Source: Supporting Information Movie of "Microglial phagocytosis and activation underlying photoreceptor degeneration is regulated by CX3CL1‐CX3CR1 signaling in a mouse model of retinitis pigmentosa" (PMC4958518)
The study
The authors use rd10 mice, a model of retinitis pigmentosa in which a Pde6b mutation makes rod photoreceptors degenerate, and ask what the microglial receptor CX3CR1 does in this setting.

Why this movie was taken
To watch live microglia in the outer nuclear layer (ONL, the layer of photoreceptor nuclei) of retinal explants from mice aged P22-24. After a title card, two panels run side by side: left, rd10;CX3CR1 GFP/+ (one working CX3CR1 copy); right, rd10;CX3CR1 GFP/GFP (no working CX3CR1). Microglia express GFP (green); Hoechst labels all nuclei (blue); propidium iodide (red, pink to magenta over blue) labels nuclei of cells whose membrane is permeabilized. Each frame is a merged confocal z-stack (40x objective), 49 s apart; a clock in seconds is printed, reading 2940 s at the end. Scale bar 5 µm.

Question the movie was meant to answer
How do microglia in the ONL move and interact with the surrounding photoreceptor nuclei, and does this differ between the two genotypes?

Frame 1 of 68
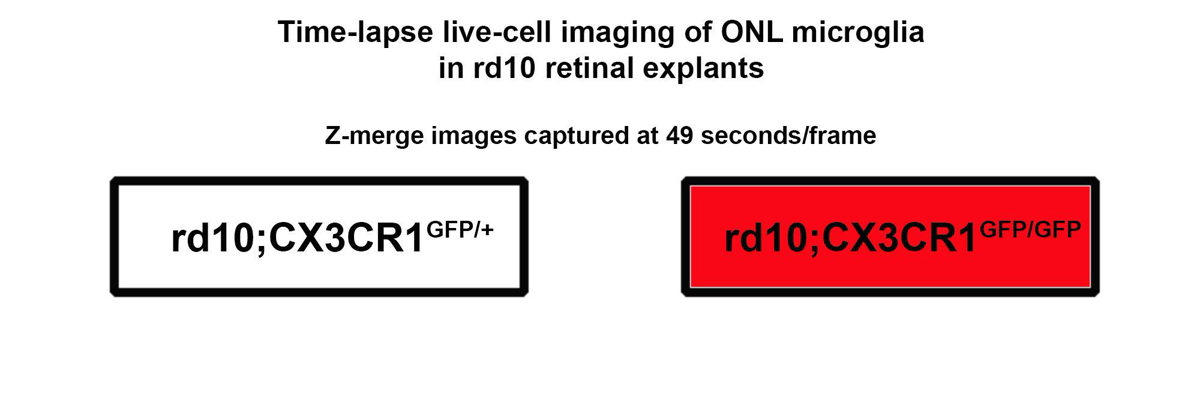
The system is the degenerating outer retina of rd10 mice, where a Pde6b mutation impairs the rod phosphodiesterase that breaks down cGMP. In rods lacking this activity, cGMP is known to build up and disturb ion balance, and the cells die over the third and fourth postnatal weeks, so explants from P22-24 should catch the layer during active loss. Microglia normally keep to the inner and plexiform layers, surveying with motile processes; in degeneration they are known to enter the ONL, where they clear dead rods and can also engulf living ones. CX3CR1 is the microglial receptor for fractalkine (CX3CL1), a neuronal ligand generally thought to restrain microglial activation.

The experiment compares microglia with one working receptor copy against microglia with none. GFP replaces the receptor gene, so it marks microglia in both genotypes, though two GFP copies may make the null cells brighter without any change in activity. Hoechst marks all nuclei, and propidium iodide those whose membranes have failed, which should help separate contact with dying cells from contact with intact ones.

This frame is only the title card naming the two genotypes, so it shows no cells, and the state of the tissue cannot yet be judged.

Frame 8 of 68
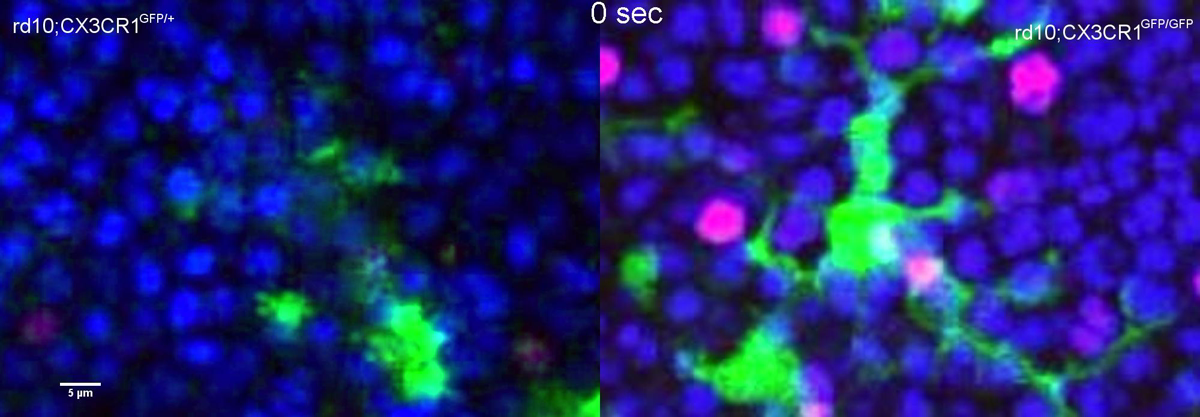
At the start of imaging, microglia have already entered the photoreceptor layer in both explants, and many rods still surround them, so degeneration is well underway but incomplete. The CX3CR1-null microglion spreads a thick trunk and several thinner branches through the gaps between nuclei, putting one cell in reach of many rods. It probably already carries captured rods: a propidium iodide-positive nucleus lies against its soma with GFP curving around it, and inside the soma's margin sits a smaller, more weakly PI-stained body that could be a condensed or partly digested rod nucleus. A merged z-stack cannot separate inside from above or below. Other permeabilized nuclei sit largely free of microglia, so not every dying rod has been captured.

In the one-copy explant, GFP shows a compact, ruffled cell body and scattered patches with few continuous processes, and only faint propidium iodide-positive nuclei. More dying cells and larger microglia without CX3CR1 would fit loss of restraint, but one starting field per genotype, differing in brightness and perhaps depth, cannot establish that.

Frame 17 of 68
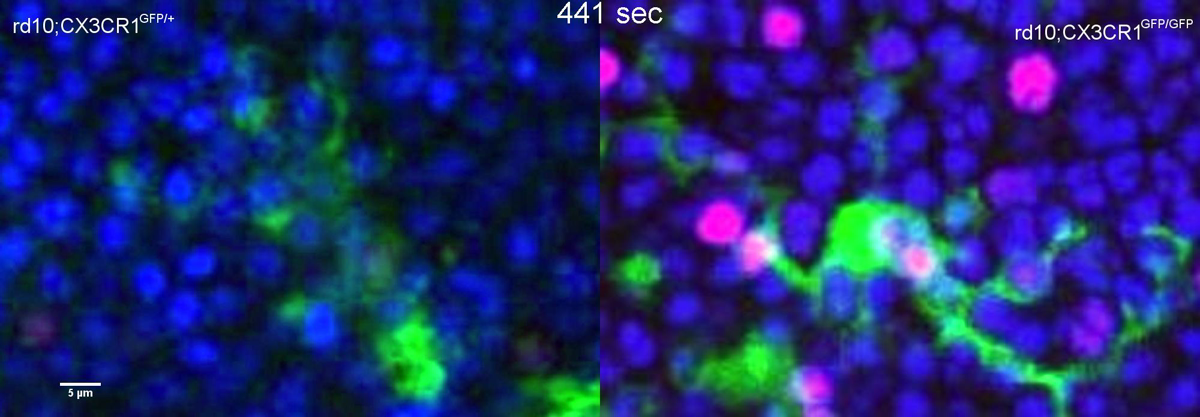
The CX3CR1-null microglion redistributes its processes within minutes while its soma stays in place, and one process captures a rod that then begins to lose its membrane. The thick trunk thins and is nearly gone by 343 s, while the opposite arbor thickens and branches. There, a process that had been cupping a PI-negative nucleus closes a GFP ring around it at 245-294 s. The ring thins afterward but GFP stays on the nucleus, and by 441 s a faint propidium iodide spot appears in its centre. Such speed suggests actin-driven remodelling. In one-copy rd10 explants, engulfed PI-negative rods are known to turn PI-positive inside phagosomes [PMC4568951]; here, enclosure is unproven and the rod may already have been failing.

At another process tip, a propidium iodide signal first appears at 294 s and strengthens by 441 s; a dying nucleus could also have been drawn into the stack. A neighbouring null microglion rings a PI-negative nucleus at 294-392 s and then loosens, so some contacts are only probes.

The one-copy microglia are motile too: a short process lengthens and then withdraws, and faint processes shift between nuclei. No new propidium iodide-bright nucleus appears, so the difference is not simply moving versus still.

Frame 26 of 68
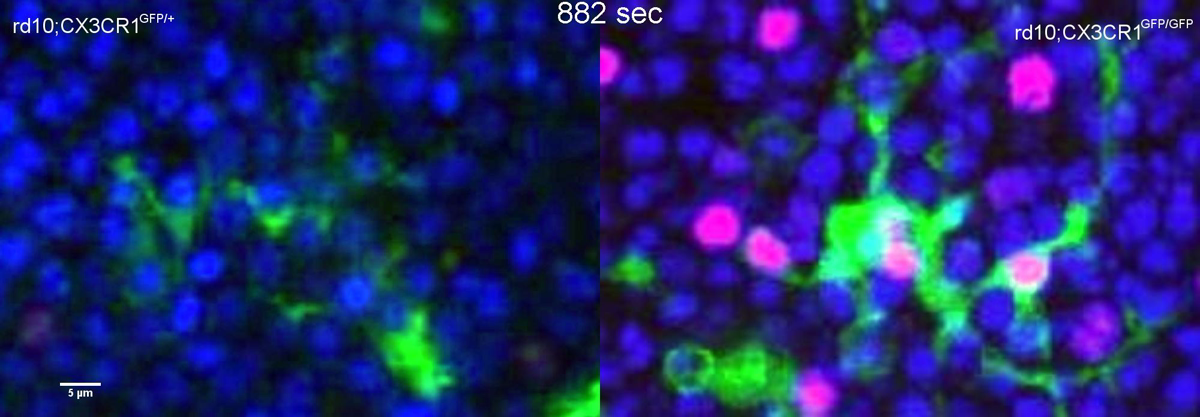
The CX3CR1-null microglion now holds a rod as its membrane fails. The nucleus its process had ringed while PI-negative fills with propidium iodide from a central spot to full brightness between 441 and 588 s without moving, and GFP thickens into a complete sleeve around it by about 686 s. Envelopment therefore came before permeabilization here, which fits engulfment of a still-intact rod, though the microglion may have chosen one already failing. At the opposite tip, GFP wraps the other newly PI-positive nucleus by 539-637 s, then thins to a faint rim and a strand that still touches it at 882 s. A fully PI-bright nucleus right beside that one gains no GFP coat, so permeabilization alone does not attract capture.

The neighbouring null microglion again throws a GFP ring around the PI-negative nucleus it had probed, between 588 and 637 s, and still holds it at 882 s. A second cup on the same cell appears at 637 s but is gone by 833 s, so not every cup is kept. The central microglion also regrows its thinned trunk, which loops around another PI-negative nucleus by 735 s.

The one-copy microglia rearrange fine branches among the nuclei, without a clear, lasting ring or a new PI-bright nucleus.

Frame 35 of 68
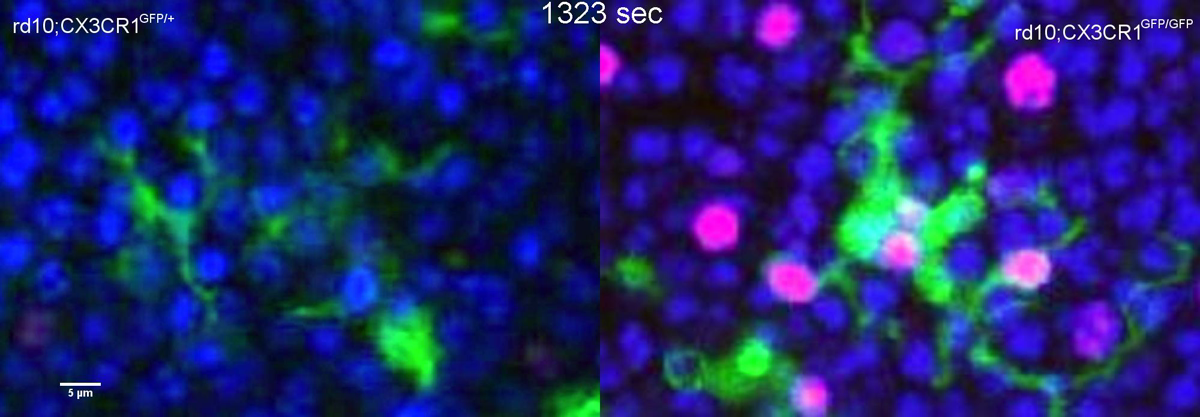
The CX3CR1-null microglion now pairs contact with displacement of a dead rod. The propidium iodide-positive nucleus from its process tip shifts about 5 µm, bit by bit and mostly between 1029 and 1274 s, while a PI-positive nucleus close by stays put. A thin process touches the moving nucleus at 882 s and a thicker one reaches it by 1323 s, and a thin GFP rim surrounds it that the stationary neighbour lacks, so the microglion is probably holding and dragging this rod.

The cell is also reallocating its mass: its soma narrows as the trunk thickens from about 1127 s and folds around a PI-negative nucleus. A process encircling a nucleus below the soma is gone by 931 s. The sleeve around the rod that turned PI-positive in its grip thins but still encircles it, and that nucleus has not moved. The neighbour's ring persists, so its PI-negative rod has been held for over 11 minutes without staining.

The one-copy microglia extend clearer, longer branches between rods. From about 980 s GFP also forms a soft rim around one PI-negative nucleus beside them, which could be a contacted rod or a microglion's own nucleus rising into the stack. No PI-bright nucleus appears there; they survey, but capture is not evident.

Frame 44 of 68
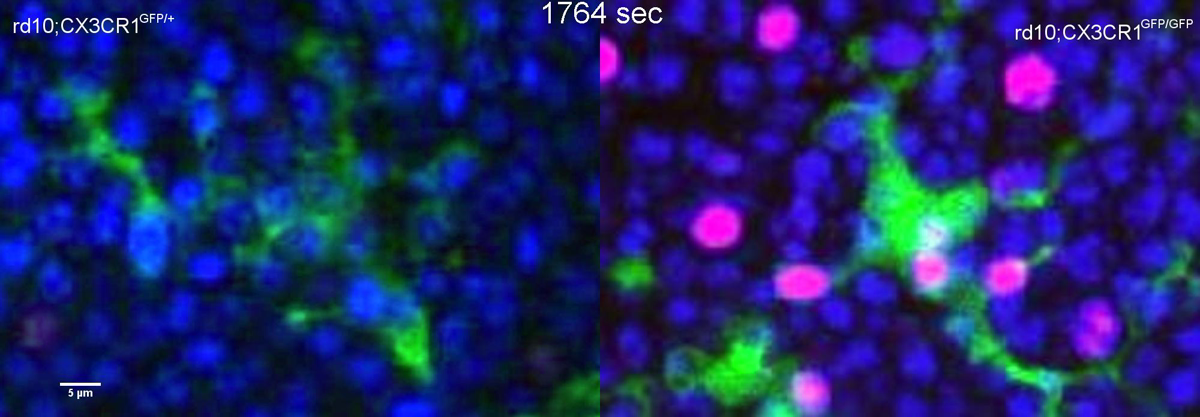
The CX3CR1-null microglion is moving its body and carrying attached rods with it, rather than only reshaping its processes. Its trailing edge draws in by about 3 µm, and the soma and thick neighbouring lobe, split by a cleft at 1323 s, join by about 1715 s around the small, weakly PI-stained nucleus. That nucleus and the PI-bright one beside it shift about 4 µm in the same direction, so both are probably adhered or engulfed, though the PI-bright one still protrudes.

Two more PI-positive nuclei respond. One, linked by a thin process, stays elongated toward the soma, suggesting traction. The other, the rod enveloped while PI-negative, starts to move: after lying still until about 1372 s, it travels about 3 µm toward the soma. In one-copy rd10 explants, engulfed rods are likewise moved toward the cell body [PMC4568951]. The distal arbor's end branches largely retract by 1617 s and partly return by 1764 s. The trunk releases its fold, and the neighbour's ring persists more faintly around its still PI-negative rod.

The one-copy microglia also remodel: one branch shortens and ends at a large PI-negative nucleus, either a contacted rod or the microglion's own. No new PI-bright nucleus appears there.

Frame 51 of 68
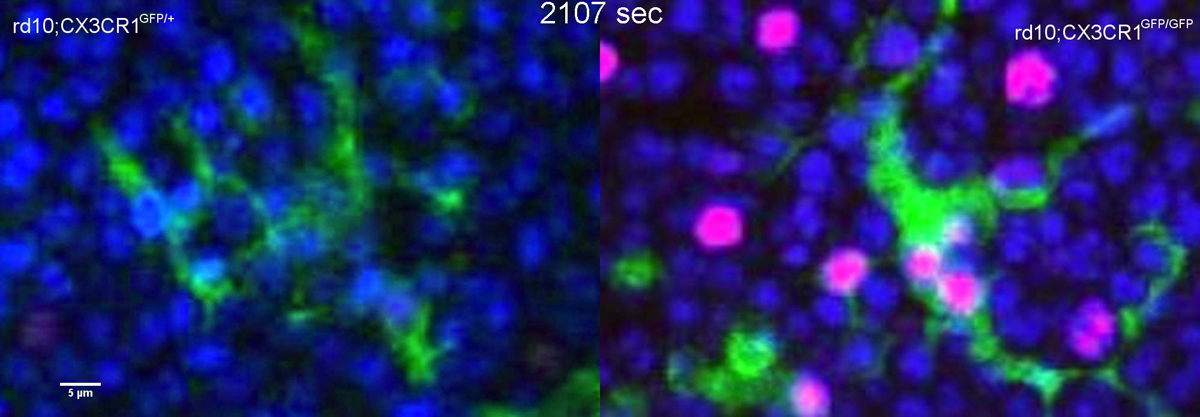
The CX3CR1-null microglion is gathering permeabilized rods against its body. The rod it enveloped while PI-negative moves about 6 µm, mostly before 1911 s, until it abuts the PI-positive nucleus beneath the soma: one rod has now gone from ringed, to permeabilized, to hauled in. The nucleus linked by a thin process stays stretched until about 1911 s, when GFP thickens at its near edge; by 2009 s it has jumped some 4 µm inward and then becomes rounder. The soma's edge facing it draws back about 4 µm over the same interval, so stretch, displacement and body retraction together strengthen the case for traction, probably by actomyosin contraction. The small, weakly PI-stained nucleus slides some 2-3 µm out along the soma's margin. Meanwhile the distal arbor regrows beyond another PI-positive nucleus without gathering it. The neighbour's ring is faint but still traceable, so its PI-negative rod has been held for over 24 minutes.

The one-copy microglion extends a branch from the far side of the large nucleus, making this more likely its own nucleus. From about 1813 s that branch cups a PI-negative rod, and by 2058 s it and a neighbouring process almost encircle a second one. Close wrapping is therefore not unique to the null genotype, but no dead rods are collected here.

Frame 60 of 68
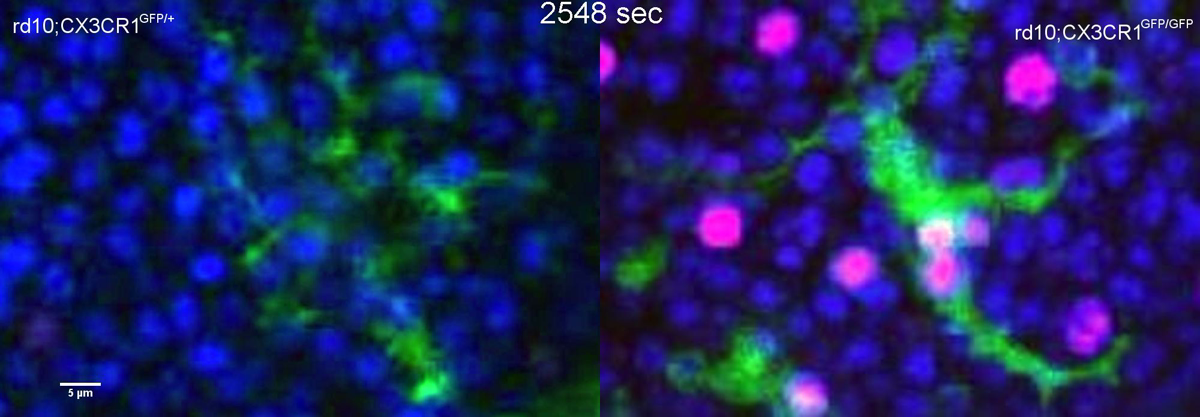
The one-copy microglion now releases its rods and relocates. Its near-complete wrap around one PI-negative nucleus opens after 2254 s, its cup slips off the other by 2303 s, and both rods stay PI-negative, so a grip lasting about seven minutes was reversible. Its branches shorten as its large nucleus shifts about 4 µm by 2352 s and 7 µm by 2450 s, and by 2401 s the cell is rounded, with GFP only as a thin rim. By 2548 s it has left the stack, probably by migrating in depth, since it never stained with propidium iodide. The movement of nucleus and branches together supports this being its own nucleus. Beside it, branches of a second one-copy microglion, whose centre is blurred and probably lies out of the stack, are becoming clearer.

The CX3CR1-null microglion instead consolidates its catch. The two PI-bright nuclei beneath its soma move some 3-4 µm toward it and overlap GFP more, consistent with deepening engulfment, with the small, weakly PI-stained nucleus alongside. The previously stretched nucleus stays separate but keeps a thin GFP rim, which free PI-positive nuclei lack, so it is probably still held. The distal arbor retracts, then thickens beside its PI-positive nucleus without moving it, and a thin process lengthens from the opposite end: the loaded cell still surveys.

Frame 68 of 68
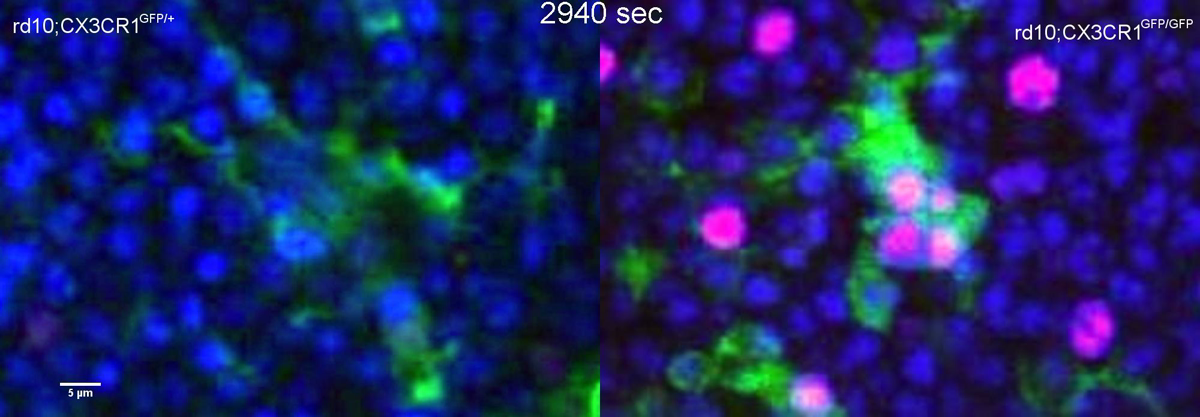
The CX3CR1-null microglion completes a dead-rod cluster by moving its mass from surveying to gathering. Its distal arbor withdraws between 2597 and about 2793 s, abandoning the PI-positive nucleus beside it, and the upper branch retracts later. Meanwhile the nuclei beneath its soma ride a further 3-6 µm toward the cell body. The separate PI-positive nucleus, the one stretched earlier, moves about 6 µm, almost all after 2842 s: GFP reaches it, it elongates, and it joins the cluster by 2940 s, again suggesting traction. GFP also folds around the far side of the small, weakly PI-stained nucleus. Four permeabilized nuclei now lie together, including the rod first ringed while PI-negative, though complete internalization remains unproven. A GFP ring around a PI-negative nucleus at 2744 s is followed by a thick sleeve that shortens inward, and the neighbour's ringed rod is still held and PI-negative, so intact rods are still being gripped.

In the one-copy explant, the second microglion spreads long branches around its blurred centre, where the departed cell had been a neighbour. It probes between PI-negative nuclei without collecting them. The contrast fits loss of restraint, but fewer dead rods there could also explain it.

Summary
In rd10 retina, dying rods share the ONL with infiltrating microglia that probe, grip and gather nuclei. The clearest sequence involves one rod and the central CX3CR1-null microglion. A process ringed this PI-negative nucleus (245-294 s) and kept contact; propidium iodide entered it from 441 s and filled it by 588 s; GFP sleeved it; and from about 1400 s it was drawn toward the soma, reaching the cluster by 2107 s. A second nucleus gained propidium iodide at a process tip by 294 s, was wrapped, then dragged in steps (1029-1274, 1911-2009, 2842-2940 s).

A small, weakly PI-stained nucleus and a PI-bright one lay in or against the null soma from the start. The soma and its lobe joined by 1715 s, carrying both. By 2940 s four permeabilized nuclei lay clustered against the cell while its distal arbor had withdrawn. A neighbouring null microglion ringed a PI-negative nucleus from 637 s and still held it at the end. Actomyosin traction and phagocytosis probably drive this, but neither was measured.

The one-copy microglia extended branches between rods (1323 s), cupped one PI-negative rod (about 1813-2254 s) and almost encircled another (2058-2254 s), then released both. That cell rounded and left the stack by 2548 s, while a second, already present nearby, spread its branches.

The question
The movie answers partly. Microglia in both genotypes move continually and wrap photoreceptor nuclei (441, 1323, 2107 s). The CX3CR1-null cells hold nuclei longer, for up to 38 minutes, and gather PI-positive ones (1323, 2107, 2940 s); the longest clear one-copy grip lasted about seven minutes and was reversed, with no gathered PI-bright nucleus. This fits CX3CR1 restraining phagocytic behaviour.

The cause stays open: there is one field per genotype, the one-copy field offers few and faint PI-positive nuclei, and GFP dose or imaging depth could hide its thin processes. Other one-copy rd10 explants do show complete engulfment of PI-negative rods [PMC4568951], so any difference is one of degree. Merged z-stacks cannot prove internalization, and neither rod survival nor an engulfment rate is measured.

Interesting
First, envelopment came before membrane failure in one rod: ringed by 245 s, PI-positive from 441 s. This matches engulfed rods turning PI-positive inside phagosomes in earlier work [PMC4568951]. I am confident of the order, not of cause: the microglion may have killed it or chosen a rod already failing. The neighbour's ringed rod stayed PI-negative for 38 minutes, so gripping does not quickly permeabilize every rod. Rod calcium or caspase reporters, with and without phagocytosis blockade, could test this.

Second, the null microglion seems to haul rods over several micrometres: one nucleus stretches, then jumps inward by 2009 s as the soma edge facing it retracts, and joins the cluster by 2940 s. I am fairly confident of traction, less so of its mechanism. Blocking myosin II or Arp2/3 during imaging would test it.

Third, permeabilization does not guarantee collection. PI-bright nuclei without a GFP coat stay in place all movie, one right beside a nucleus that is dragged away, while the hauled ones carry GFP rims. Capture may depend on eat-me signals such as phosphatidylserine, or on depth; this is tentative. Annexin-type reporters with full z-stacks would distinguish these.

